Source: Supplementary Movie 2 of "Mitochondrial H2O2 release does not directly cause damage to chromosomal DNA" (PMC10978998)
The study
The authors express the enzyme D-amino acid oxidase (DAAO) at chosen sites in human RPE1-hTERT cells. DAAO makes H2O2 only when given D-amino acids such as D-alanine, so production can be switched on and titrated. They compare the effects on DNA and cell cycle of H2O2 made at the nucleosomes or at the outer mitochondrial membrane.

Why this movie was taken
It follows the cell cycle in single live cells whose DAAO is fused to histone H2B, so it sits at the nucleosomes, in 10 mM D-alanine. Supplementary Movie 1 is the control in L-alanine. Cells carry the FUCCI reporter, shown in false colour: blue (mKO2-CDT1) marks G0/1 and green (mAG1-Geminin) marks S/G2; in a normal cycle, cells are colourless in mitosis. Single panel, 102 frames over 25.5 h (about 15 min apart, calculated). The stated scale bar is 60 µm, but none is visible in the frames checked.

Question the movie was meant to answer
How do cells move through the cell cycle phases while H2O2 is produced at the nucleosomes?

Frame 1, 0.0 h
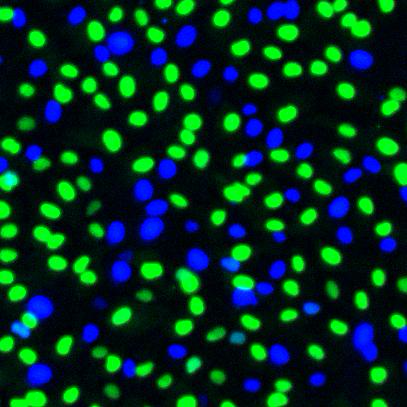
These RPE1 cells carry a cell-cycle reporter built on two alternating waves of protein destruction. The CDT1 fragment builds up in G0/G1 and is degraded once S phase begins. The Geminin fragment builds up through S and G2, then is destroyed when APC/C becomes active at the end of mitosis and stays active in G1. DAAO fused to H2B sits on chromatin and turns D-alanine and oxygen into H2O2 beside the DNA. There, iron could convert the peroxide into hydroxyl radicals that break strands. In other work on RPE1 cells, such damage engages ATM/ATR checkpoints and p53–p21, so the experiment probes whether and where cells stop.

At the start the population is asynchronous but weighted toward S/G2: Geminin-positive nuclei outnumber CDT1-positive ones about two to one. A few nuclei hold both reporters, so they are probably changing phase, from G1 into S or the other way, although some apparent double signals are just touching or overlapping nuclei. Dim Geminin nuclei are probably in early S phase. Several CDT1-positive nuclei are unusually large, perhaps from cells that had already left the cycle or become polyploid. Cells past anaphase and newborn cells would carry little signal, so they cannot be counted here. No response to H2O2 can be read from a single frame.

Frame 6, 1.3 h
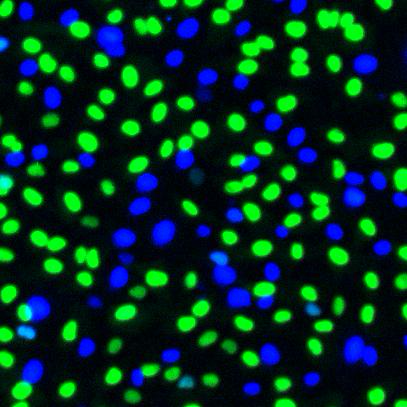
The first cells leave S/G2 by two different routes. One cell below the centre divides: its bright Geminin nucleus vanishes between 0.25 and 0.5 h, a single frame interval, and two very faint CDT1 nuclei soon appear close by and separate. That is how L-alanine control cells divide, so this cell was probably already committed to mitosis.

At least two other Geminin-positive cells appear to leave without dividing. Near the centre, one bright nucleus loses nearly all its reporter over about an hour, yet stays whole, neither rounding up nor splitting. Neighbours keep their signal, so bleaching is unlikely, and the faint CDT1 tint that remains suggests a G1-like state is starting. A double-positive nucleus lower in the field also shifts from mostly Geminin toward CDT1. Probably APC/C-Cdh1 has switched on early in G2. In RPE1 cells with DNA breaks in G2, p21 triggers this collapse by inhibiting CDK2, and losing Cdh1 makes it rarer (PMC12316910). Neither p21 nor damage is visible here.

S-phase entry has not stopped: another double-positive nucleus nearby loses CDT1 and gains Geminin. Most cells have not changed phase.

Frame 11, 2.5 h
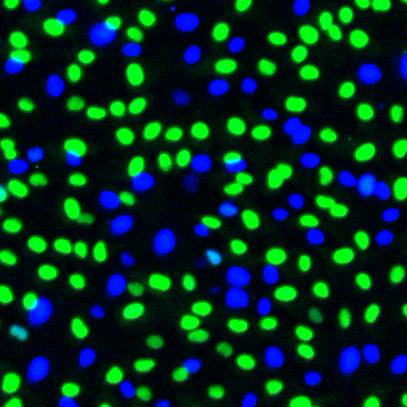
The central cell that lost Geminin without dividing now settles into a G1-like state. Its last trace of Geminin is gone by about 1.8 h, and the CDT1 reporter then rises slowly in a nucleus that is still single and whole. A lower cell that was turning from Geminin to CDT1 completes the same switch. The two small daughters of the cell that divided early also move apart and brighten in CDT1, so both routes lead to the same reporter state; what separates them is one large nucleus against two small ones. Destroying Geminin is fast, whereas CDT1 must be made and its fluorophore must mature, so cells on either route pass through a dim gap. Early APC/C-Cdh1 activation remains the best guess for the undivided cells.

S-phase entry continues in parallel. One lower double-positive nucleus loses its CDT1 and keeps dim Geminin, and a few others, including a large one, shift more slowly toward Geminin.

Most Geminin-positive cells simply stay so, and I see no new division. In the L-alanine control, several cells had divided by this time, so many here may be held at the G2 checkpoint.

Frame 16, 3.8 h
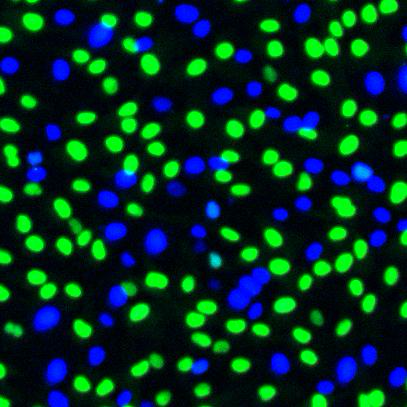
Another cell is probably leaving G2 without dividing. In the upper middle of the field, a single nucleus steadily loses most of its Geminin reporter over this interval while staying whole, and its neighbours keep theirs. It has no visible CDT1 yet, as expected in the dim gap, so early APC/C-Cdh1 activation remains the best guess. Ahead of it, the central cell that lost Geminin earlier keeps gaining CDT1. A dim nucleus above it does the same; it was already dim in CDT1 at the start, so it may have left S/G2 just before filming. The two small daughters near the centre also brighten.

S-phase entry still continues. The lower-left double-positive nucleus loses nearly all its CDT1, another near the centre shifts the same way, and a few CDT1-rich nuclei gain a little Geminin. Peroxide at the nucleosomes has therefore not blocked every G1/S crossing.

I see no new division. Two touching nuclei move apart right of centre, but both keep strong Geminin, so they are migrating neighbours rather than new daughters. This adds to the case for a G2 hold.

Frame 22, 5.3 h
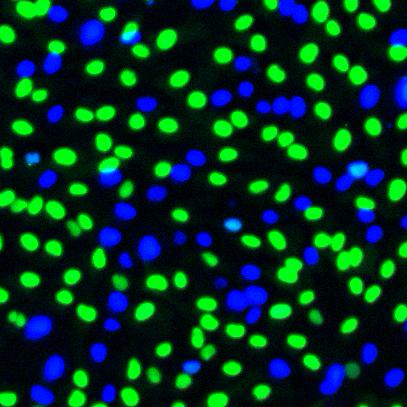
The upper-middle cell that was losing Geminin now completes its exit from S/G2 without dividing. Its last Geminin signal fades by about 4.8 h, and a faint CDT1 tint follows in the same single nucleus. A second cell near the lower right starts down this path: one of two touching Geminin-positive nuclei dims sharply from about 4.3 h, without rounding up or splitting, while its neighbours stay bright. The cells exit one at a time, so each probably switches on APC/C-Cdh1 at its own moment, perhaps set by its position in G2 or its damage load. The central cell that exited first keeps brightening in CDT1, so its G1-like state holds, and so does that of the two small daughters from the early division.

S-phase entry also continues. A central double-positive nucleus loses its CDT1 and keeps Geminin, while a few CDT1-rich nuclei gain Geminin slowly.

Most Geminin-positive cells still neither divide nor exit, and I see no new division. Over 5 h this fits a G2 hold better than chance, though slow S phase could contribute.

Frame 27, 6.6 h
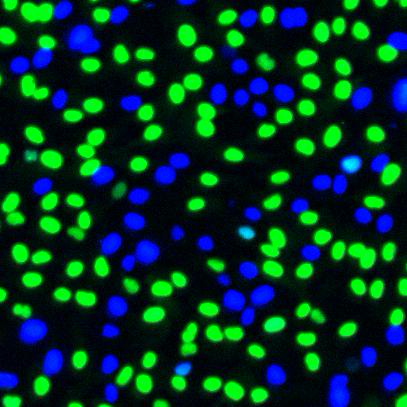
More cells are leaving S/G2 one at a time without dividing. The lower-right cell that had begun to exit loses nearly all its Geminin and picks up a faint CDT1 tint, still as a single nucleus. Left of centre, another nucleus fades steadily from about 5.6 h without rounding up or splitting, while its neighbours stay bright. A third, in the upper part of the field, just begins to dim by 6.6 h. The upper-middle cell that exited earlier now gains CDT1, repeating the same order: fast Geminin destruction, then slow CDT1 accumulation. This repetition makes a regulated switch, probably early APC/C-Cdh1 activation, likelier than random reporter loss.

S phase still advances in some cells. The central double-positive nucleus shifts further toward Geminin, and a dim Geminin nucleus lower left of centre brightens. A small, speckled nucleus near the left edge also loses CDT1, but it may be unhealthy.

Most Geminin-positive cells remain on hold, and I see no clear division.

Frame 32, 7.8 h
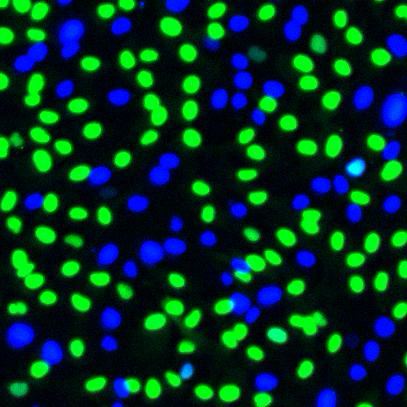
More cells are now leaving S/G2 without dividing, and the starts remain staggered. The left-of-centre cell loses its last Geminin by about 7.8 h and keeps only a faint CDT1 tint in one whole nucleus. The upper cell that had just begun to dim loses most of its Geminin too. Two new cells follow: one at upper right fades from about 7.1 h, and one at the lower-left edge also dims, while their neighbours stay bright. Exits may be becoming more frequent, as expected if damage signalling gradually pushes held G2 cells past the threshold for APC/C-Cdh1 activation, but the numbers are small. The upper-middle cell that exited earlier keeps gaining CDT1.

S-phase entry still works: the central double-positive nucleus sheds its remaining CDT1 over about an hour and keeps Geminin, and the right-hand double-positive gains some Geminin. Most Geminin-positive cells stay put, and I see no clear division.

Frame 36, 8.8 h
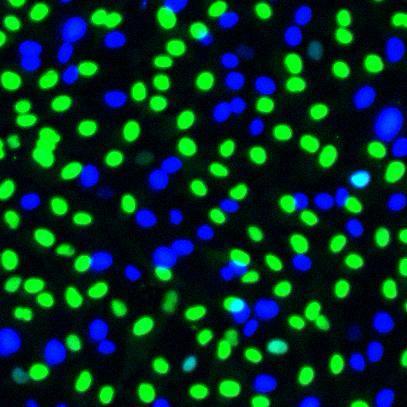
The stream of cells leaving S/G2 without dividing continues. A Geminin-positive cell left of and above the centre starts to dim by 8.1 h and is almost dark by 8.8 h, as a single whole nucleus among bright neighbours. Loss within about an hour again points to active destruction, probably by APC/C-Cdh1, rather than gradual dilution or bleaching. Cells that began earlier are further along: the upper cell now keeps only a faint CDT1 tint, while the upper-right and lower-left ones lose more Geminin as CDT1 begins to show.

One held cell in the lower centre does something different and appears to be dividing. Its Geminin signal is a smooth, bright disc at 8.6 h, as in a rounded mitotic cell; by 8.8 h the body has lengthened and most of the signal has gone. A drop this abrupt fits APC/C activation at anaphase, and it is much faster than the exits. A second lower-centre nucleus that looks suddenly dim at 8.8 h had been overlapping a bright neighbour, so it is more likely an ordinary exit than a mitosis.

S-phase entry persists: a lower-centre double-positive nucleus sheds CDT1, and the right-hand one gains Geminin. Most other cells hold their phase.

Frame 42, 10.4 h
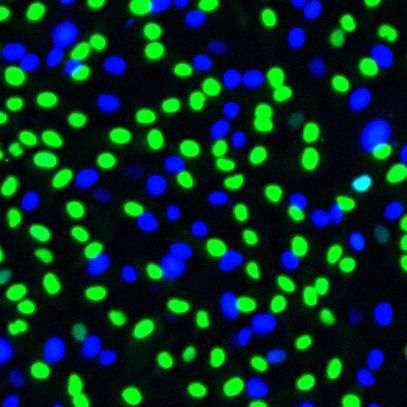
One held cell completes mitosis while many others bypass it. The elongated lower-centre cell loses its last Geminin by 9.1 h, and two very faint CDT1 nuclei lie side by side in its place. They move apart steadily through 10.4 h and slowly brighten, so they are its daughters. The G2 block is therefore not absolute.

Cells keep leaving S/G2 without dividing in several places at once. Right of and above the centre, one Geminin-positive nucleus dims from about 9.3 h and is nearly dark by 10.4 h, still single and whole beside bright neighbours. Nuclei at the right, lower left and left edge also lose Geminin, while earlier exits at upper right and left of centre now show only dim CDT1. The other lower-centre nucleus that had dimmed fades over about an hour to a single faint CDT1 nucleus, an exit rather than a division. One lower double-positive nucleus loses Geminin while already holding CDT1. The continuing recruitment fits a gradually crossed threshold for early APC/C-Cdh1 activation.

S-phase entry continues, as another lower double-positive nucleus sheds CDT1 and keeps Geminin. Most Geminin-positive cells still hold.

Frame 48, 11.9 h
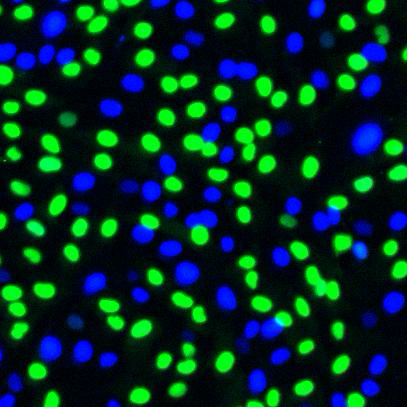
Cells keep leaving S/G2 without dividing. Two more begin now: a left-hand nucleus dims from about 10.9 h, and a nucleus right of centre fades over the same period. Both stay single and whole beside bright neighbours. Earlier exiters at the right, lower left, left edge and right of centre have lost nearly all their Geminin and carry faint CDT1, while two older ones near the top gain more. No exited cell visibly returns to S phase, so the G1-like state looks stable so far.

A left-hand Geminin-positive nucleus gains a CDT1 tint before losing Geminin. Perhaps falling CDK activity stabilises CDT1 before APC/C-Cdh1 is fully on, so the order may vary between cells. In other work on RPE1 cells, inhibiting CDK2 in G2 is enough to bring back CDT1 (PMC12316910).

The two daughters born at about 9 h now lie farther apart and gain CDT1, as small nuclei that make a useful contrast with the larger nuclei of cells that skipped division.

S-phase entry persists, as the bright right-hand double-positive nucleus sheds most of its CDT1 between 11.1 and 11.9 h.

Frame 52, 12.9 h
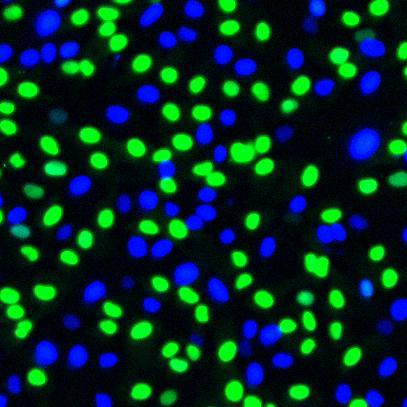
Two more held cells probably break through the G2 block into mitosis. Near the centre, a small Geminin-positive nucleus is intact at 12.4 h. By 12.6 h its Geminin has spilled through the cell body, and by 12.9 h the signal has gathered into a bright, compact mass against its neighbour. This fits nuclear envelope breakdown followed by rounding, although envelope rupture is possible. Right of centre, a squarish cell whose Geminin had already spread beyond the nucleus loses all its signal between 12.1 and 12.4 h, and a tiny, faint CDT1 nucleus is left in its place. L-alanine control cells pass through the same spilling, rounding and sudden loss when they divide, so APC/C activation at anaphase is the likely cause; a second daughter is not secure, because CDT1-positive neighbours crowd the spot.

Exit without division remains commoner. The left-hand and right-of-centre cells lose nearly all their Geminin, and several more at the left, right edge and lower right dim while gaining a CDT1 tint. This overlap supports my view that CDT1 can stabilise before Geminin is fully destroyed.

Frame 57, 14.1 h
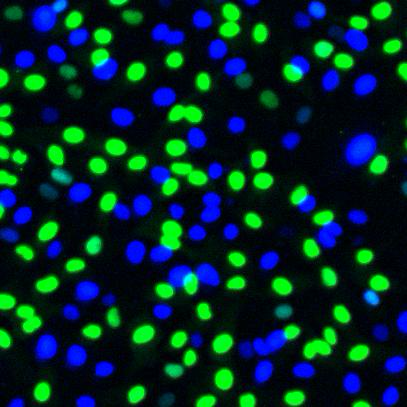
Exit from S/G2 without division now involves several cells at once. In the upper middle of the field, two neighbouring Geminin-positive nuclei fade from about 13.1 h, and a third nearby loses nearly all its Geminin. A touching pair at upper left fades almost together, and two more dim at the top edge. All stay single and whole beside bright neighbours. The paired timing might reflect sister cells with similar cycle age or damage, but their lineage is unseen. This fits more held cells reaching the APC/C-Cdh1 switch. Left and lower-centre nuclei again gain a CDT1 tint while Geminin remains, and earlier exiters at right of centre and top build up more CDT1.

The central cell that appeared to enter mitosis loses its bright Geminin mass between 13.1 and 13.4 h, leaving only its neighbours. That fits APC/C activation at anaphase, though I cannot identify daughters.

One CDT1-rich cell at lower right gains a little Geminin, but I see no completed S-phase entry, so G1/S crossing may be slowing.

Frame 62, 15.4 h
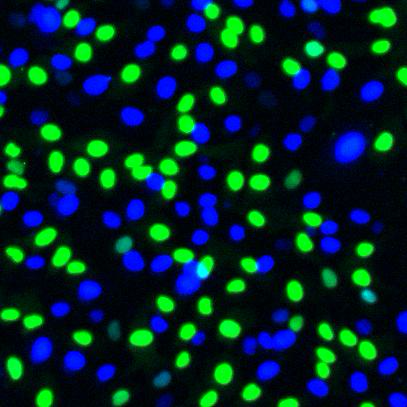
Exit from S/G2 without division keeps spreading, and the earlier exits are settling. Right of centre, a bright nucleus starts dimming at about 14.6 h and is well on its way down by 15.4 h, with roughly half its displayed Geminin gone, still single and whole. A left-edge nucleus and one at lower left also fade beside bright neighbours.

Cells seem to make the switch in two orders. The upper-middle exiters become almost dark before a faint CDT1 tint appears, whereas left-hand, lower-centre and right-hand nuclei gain CDT1 while Geminin is still falling. This reporter's destruction by SCF-Skp2 depends on CDK phosphorylation, so an early fall in CDK activity, perhaps through p21, could spare CDT1 before APC/C-Cdh1 is fully active.

S-phase entry has not stopped: the CDT1-rich lower-right cell shifts clearly toward Geminin. It is one of few, so slowing remains possible. I see no clear division; two central Geminin-positive nuclei merely move apart, both still bright.

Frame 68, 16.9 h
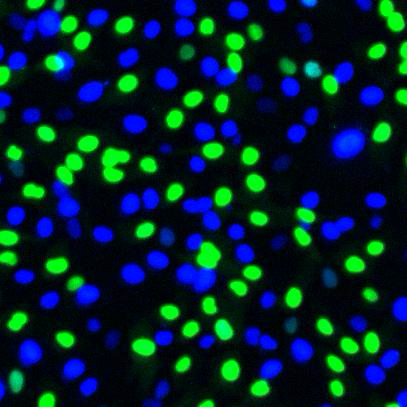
Cells go on leaving S/G2 without dividing, and the balance of the population has shifted: by rough count, CDT1-positive nuclei now at least match the Geminin-positive ones that dominated at the start. With hardly any divisions seen, much of that shift probably comes from these exits. Left of centre, one migrating cell loses its Geminin and keeps dim CDT1, always as a single nucleus. The right-of-centre and left-edge exiters also finish, while two upper nuclei and one at lower right fade beside bright neighbours.

The CDT1-first order recurs. An upper-right double-positive nucleus gains CDT1 while still holding Geminin, as do nuclei at lower left and lower centre. This fits CDK activity falling before APC/C-Cdh1 is fully active, though neither is measured.

The lower-right cell completes S-phase entry, shedding its CDT1 within about an hour and then gaining Geminin. Even late in the treatment, G1/S is therefore not fully closed, though such entries remain few. I see no clear division.

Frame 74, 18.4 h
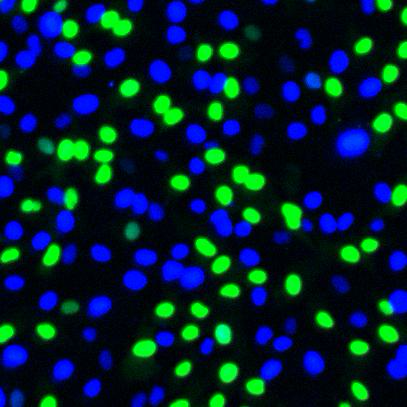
Held cells keep leaving S/G2 without dividing, and one gives an unusually clear time course. Left of centre, a Geminin-positive nucleus starts to dim by about 17.2 h and is almost dark by 18.4 h, with only a faint CDT1 tint. It stays single and whole throughout, while its neighbours remain bright. This steady loss over little more than an hour fits APC/C-Cdh1 destroying Geminin, though that activity is not measured.

The upper-right double-positive cell now completes the CDT1-first order: having gained CDT1 while Geminin was still high, it loses most of its Geminin. This supports the two orders being different routes into the same G1-like state. Other nuclei at the left, lower left and top also fade, and earlier exiters build up CDT1.

I see no clear division or new S-phase entry. Two bright nuclei above the first cell come together from separate positions, so they are neighbours, not daughters. Many Geminin-positive cells still hold.

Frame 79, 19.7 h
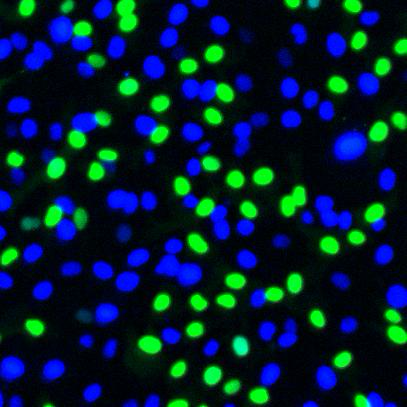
Held cells continue to leave S/G2 without dividing, most clearly on the left side of the field. A notched, two-lobed nucleus there loses most of its Geminin between 18.4 and 19.7 h and gains a CDT1 tint. Its lobes fade together without separating, so they probably belong to one misshapen or binucleate cell rather than to daughters. A nearby nucleus starts fading at about 18.9 h, and one at upper left dims too, both beside bright neighbours.

Cells already exiting finish the switch: two left-hand nuclei and the upper-right one lose their last Geminin and keep CDT1. The lower-centre nucleus gains CDT1 while its Geminin is still high. Since several cells show both signals midway, the two orders I described may be ends of a continuum, set by how far CDK activity falls before APC/C-Cdh1 is fully active.

I see no clear division or S-phase entry. A bright pair right of centre only moves apart, and many Geminin-positive cells still hold.

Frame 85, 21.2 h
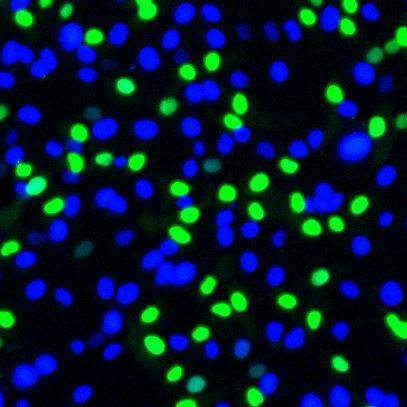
Held cells keep leaving S/G2 without dividing, and one near the centre shows the whole course. Its nucleus is bright in Geminin at 19.7 h, begins to dim at about 19.9 h and is mostly dark by 21.2 h with a faint CDT1 tint. It stays single and whole beside bright neighbours, again fitting regulated destruction, probably by APC/C-Cdh1.

The lower-centre cell that gained CDT1 while its Geminin was high now loses most of its Geminin within about an hour and keeps clear CDT1. A nearby nucleus reaches the same low-Geminin state with much less CDT1. This contrast supports a continuum in which CDT1 stabilisation and Geminin destruction overlap to different degrees.

Several nuclei at left and upper left also finish fading, and one at upper right begins to. A left-hand cell gains CDT1 before its Geminin falls, so recruitment continues. S-phase entry is not quite over: at the top edge, a double-positive nucleus sheds its CDT1 by about 20.7 h and keeps Geminin. I see no clear division or return from the G1-like state, though many Geminin-positive cells still hold.

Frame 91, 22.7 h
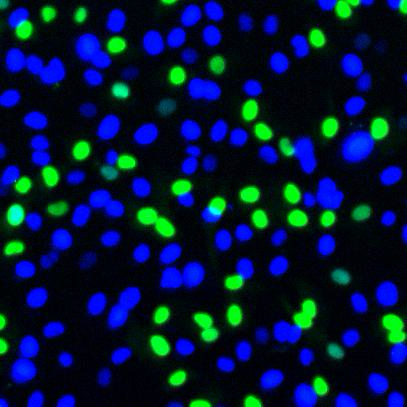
Several more held cells leave S/G2 without dividing, at overlapping times. At right, two nuclei stay bright in Geminin until about 21.5 to 22.0 h, then dim steadily and have lost a third to a half of their displayed signal by 22.7 h, each single and whole beside bright neighbours. Others at left, upper middle and lower right also fade. This late cluster fits more cells reaching the APC/C-Cdh1 switch after a long hold, though neither damage nor APC/C activity is measured.

The near-centre cell that began exiting at 19.9 h loses its last Geminin by about 22 h and keeps only dim CDT1, as do the upper-right exiters. CDT1 therefore still lags in these cells, whereas an upper-left nucleus gains CDT1 while its Geminin remains high, so both orders persist.

Apparent double signal in the centre comes from a Geminin-positive cell migrating over a CDT1-positive one, not from a phase change. Bright pairs formed by approaching neighbours are not daughters either. I see no clear division or S-phase entry.

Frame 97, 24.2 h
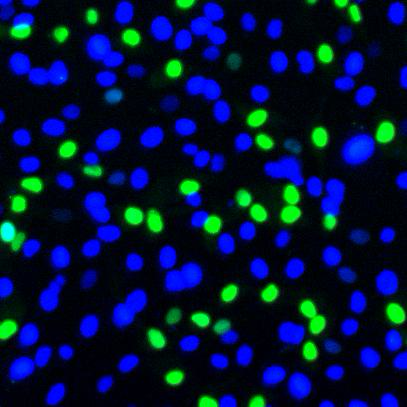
Held cells keep leaving S/G2 without dividing, and by rough count CDT1-positive nuclei now outnumber Geminin-positive ones by more than two to one, reversing the starting balance. On the left, one nucleus already fading at 22.7 h loses its remaining Geminin steadily by about 24.0 h. It stays single and whole among bright neighbours, with only a trace of CDT1. The right-hand exiter also finishes, and right of centre and in the upper left two more nuclei trade Geminin for CDT1.

Recruitment continues: nuclei in the lower centre and at the left edge dim, and one near the centre starts by about 24.0 h. The bright left-edge double-positive nucleus instead gains CDT1 while its Geminin stays high, so CDK activity may have fallen there before APC/C-Cdh1 is fully on.

I see no clear division, S-phase entry or return from the G1-like state. Cells that skipped mitosis should keep replicated DNA despite their G1-like reporter, although DNA content is not measured here.

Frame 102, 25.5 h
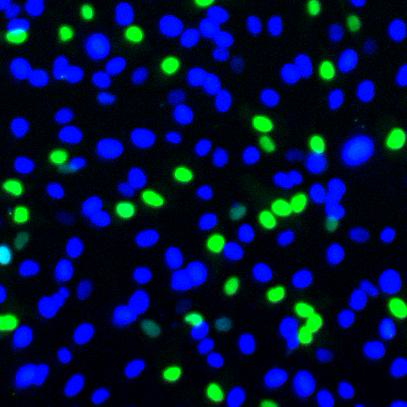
As the movie ends, held cells are still leaving S/G2 without dividing, so the switch has not run its course. On the left, one Geminin-positive nucleus fades steadily from 24.2 to 25.5 h and gains a CDT1 tint as it slides against a CDT1-positive neighbour. A left-edge nucleus, one near the centre and one in the lower centre dim over the same hour, single and whole beside bright cells. Earlier exiters in the upper middle and lower centre lose their last Geminin, and an upper-right nucleus just starts to fade. The bright left-edge double-positive cell still keeps both reporters.

CDT1-positive nuclei now outnumber Geminin-positive ones a little over three to one. I see no clear division, S-phase entry or return from the G1-like state. The commonest visible outcome of the 25 h is thus a long S/G2 hold, then mitotic bypass, probably through p53–p21 and early APC/C-Cdh1. The L-alanine control ends with a similar ratio but reaches it by dividing, so the route, not the ratio, sets the D-alanine cells apart. That points to DAAO activity as the cause. Whether the exit is permanent senescence needs longer follow-up.

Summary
FUCCI reads two destruction systems: SCF-Skp2 removes CDT1 during S phase, and APC/C-Cdh1 removes Geminin in G1. H2B-DAAO makes H2O2 beside DNA, so damage could alter CDK activity and both reporters. At 0 h, Geminin-positive (S/G2) cells predominate about two to one. By about 1.3 h, the first single, whole nuclei lose Geminin without dividing, and then build up CDT1. Such exits recur one by one until 25.5 h; nearly 70 could be followed, each typically taking about 1.5 h, and they are clearly commoner after about 7.5 h. Most other Geminin-positive cells hold for hours. Mitosis is rare: two cells divide into two daughters (0.3–0.5 h and 8.6–9.1 h), two more probably do at 12–13.4 h, and I found none later. Some cells still enter S phase, mostly before 12 h, once at 15–17 h and once at 19–21 h. CDT1-positive cells draw level at about 15 h and lead about threefold at 25.5 h. The likely cause is a DNA-damage checkpoint followed by p53–p21 and early APC/C-Cdh1, but none of these was measured.

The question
With H2B-DAAO and D-alanine present, most S/G2 cells stay there for hours, then many pass directly into a G1-like state, skipping mitosis. Few divide, S-phase entry dwindles, and I saw no exited cell return to S phase. The L-alanine control sharpens this. Its cells round up, lose Geminin within 15–30 min and leave small CDT1 daughters; about a hundred such losses occur, S-phase entry goes on throughout, and nuclei in view rise from about 250 to 310, whereas here they fall from about 190 to 155. The control also ends near three CDT1 cells per Geminin cell, so the ratio alone shows nothing. Exited nuclei here are about 1.6 times the area of newborn control G1 nuclei, as expected if replicated DNA was never shared out. The movie answers the descriptive question well and, with the control, points to DAAO activity; it lacks damage markers and DNA content. FUCCI cannot separate late S from G2, bright nuclei saturate the display so early Geminin loss is hidden, and crowding could hide mitoses.

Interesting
1. Reporter order varies. Some nuclei go dark before CDT1 appears; others gain CDT1 while Geminin is high, as at 18.4 h (lower centre) and 25.5 h (left edge), with every degree between. CDK activity may fall before APC/C-Cdh1 is fully active; in RPE1 cells, CDK2 inhibition in G2 alone brings back CDT1 and collapse to G1 (PMC12316910). The variation is clear, the cause a guess. Test: add a CDK2 activity sensor and tagged p21, and inhibit Cdh1 or Skp2.

2. Exit times range from about 1 h to beyond 25 h, and a few cells divide instead. Cycle position, DAAO level or p53 dynamics could set each cell's delay and route. The spread is clear, its source unknown. Test: synchronise cells, or track PCNA, DAAO level and a p53 reporter together.

3. S-phase entry continues early but becomes rare, unlike in L-alanine. The G1/S barrier may strengthen slowly, or the few cells already committed may run out while new G1 daughters are not supplied. I am fairly sure of the decline. Test: pulse EdU at several times, with p21 staining, against L-alanine and p53-null cells.

